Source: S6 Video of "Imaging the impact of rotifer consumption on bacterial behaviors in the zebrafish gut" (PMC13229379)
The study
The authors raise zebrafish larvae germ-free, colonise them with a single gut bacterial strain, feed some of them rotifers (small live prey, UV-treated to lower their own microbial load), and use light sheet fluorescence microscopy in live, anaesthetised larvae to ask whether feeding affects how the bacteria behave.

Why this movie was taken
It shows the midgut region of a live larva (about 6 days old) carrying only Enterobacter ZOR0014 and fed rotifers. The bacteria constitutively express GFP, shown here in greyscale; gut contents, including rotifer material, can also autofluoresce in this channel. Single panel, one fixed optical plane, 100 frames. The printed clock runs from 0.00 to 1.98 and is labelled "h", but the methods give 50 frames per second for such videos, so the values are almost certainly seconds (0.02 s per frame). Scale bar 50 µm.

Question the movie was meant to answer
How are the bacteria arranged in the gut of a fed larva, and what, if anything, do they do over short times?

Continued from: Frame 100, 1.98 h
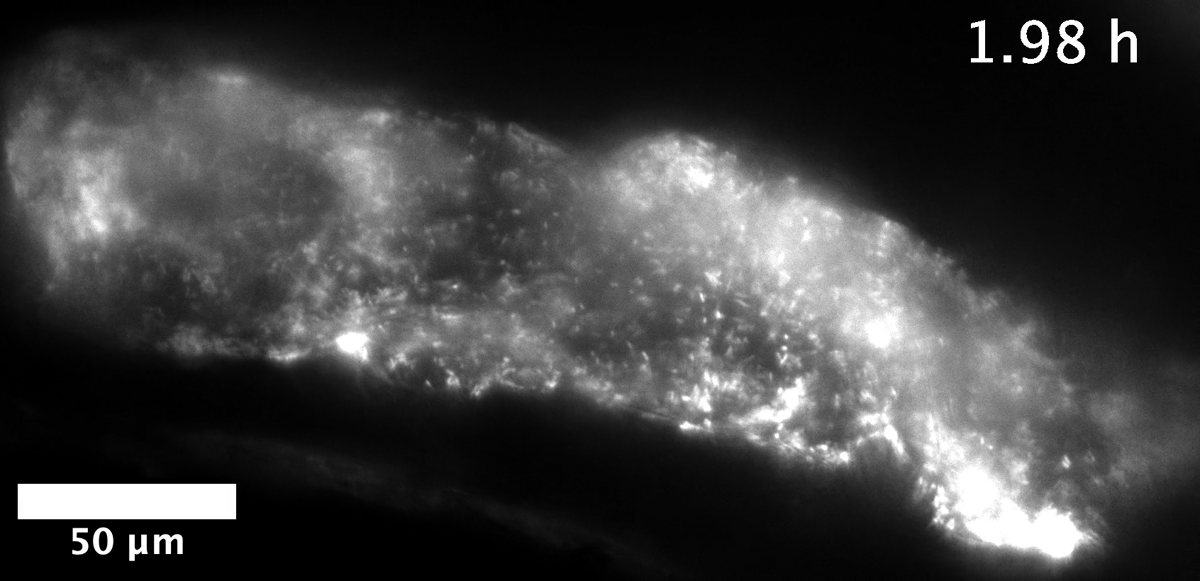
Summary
The larval midgut holds *Enterobacter* in a lumen shared with mucus and food, where cells can swim freely, be tethered, or pack together. From 0.00 to 1.98 s (reading "h" as s), discrete cells crowd the darker fluid and small clusters line one wall, while a bright mass fills the tapering end behind a broad haze. In the companion z-stack of what appears to be this same gut, mass and haze also glow in the red rotifer channel, so they are probably rotifer remains with bacteria among them, not pure aggregates. Signal falls by about 15–20% across lumen and tissue by 0.22, from bleaching or illumination. Throughout, individual cells run straight for 5–10 µm at about 15–50 µm/s, in all directions, past cells that stay put. Clusters mostly rock or change focus, notably near 0.78–0.84 and 1.66–1.74.

The wall does not hold throughout. The blunt end slips about 1 µm sideways by 0.44, and from about 1.0 the whole gut slides nearly 2 µm toward its blunt end with a slight rotation. It moves almost as a rigid block, which fits passive drift better than contraction.

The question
The movie largely answers the question. *Enterobacter* occupy the fed lumen both as clusters, mostly along one wall, and as many discrete cells. Over short times some cells stay held while others swim: dozens of directed tracks last 0.2 s or more, far more than survive when frame order is scrambled, and with no overall preferred direction, so neither shared flow nor drift explains them. Crowding and movement in depth still prevent a motile fraction. Two seconds cannot show growth, lasting aggregation or clearance. The companion unfed larva shows a dense midgut aggregate instead, consistent with a feeding effect, but single larvae cannot establish that rotifers cause the motility.

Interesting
1. Swimmers are easiest to follow in the darker pocket beside dense clusters, and near 0.18–0.22 one cell separates from a bright spot beside a clump. Clumps might release swimmers, or swimmers might collect near food. Co-occurrence is fairly certain, exchange is not. Sparse two-colour labelling and fast volumetric tracking would test exchange; a flagellar-motor mutant would test motility.

2. A wall-side clump moves with the nearby wall by about 1.5 µm between 0.70 and 1.98, and landmarks all along the gut move with it. It may be stuck to mucus or epithelium, but the shared motion says little about attachment. I am sure of the shift and moderately sure it is drift. Mucus labelling and a sharp tissue landmark outside the gut, filmed through contractions, would separate these.

3. The haze at the blunt end keeps a dim centre throughout. The companion stack shows little red rotifer signal there, unlike in the tapering half, so this haze is probably mostly bacteria and the dim centre need not be food; it may simply lie out of focus. Confidence is low. Labelled rotifers and full-depth two-channel stacks at video rate would distinguish them.

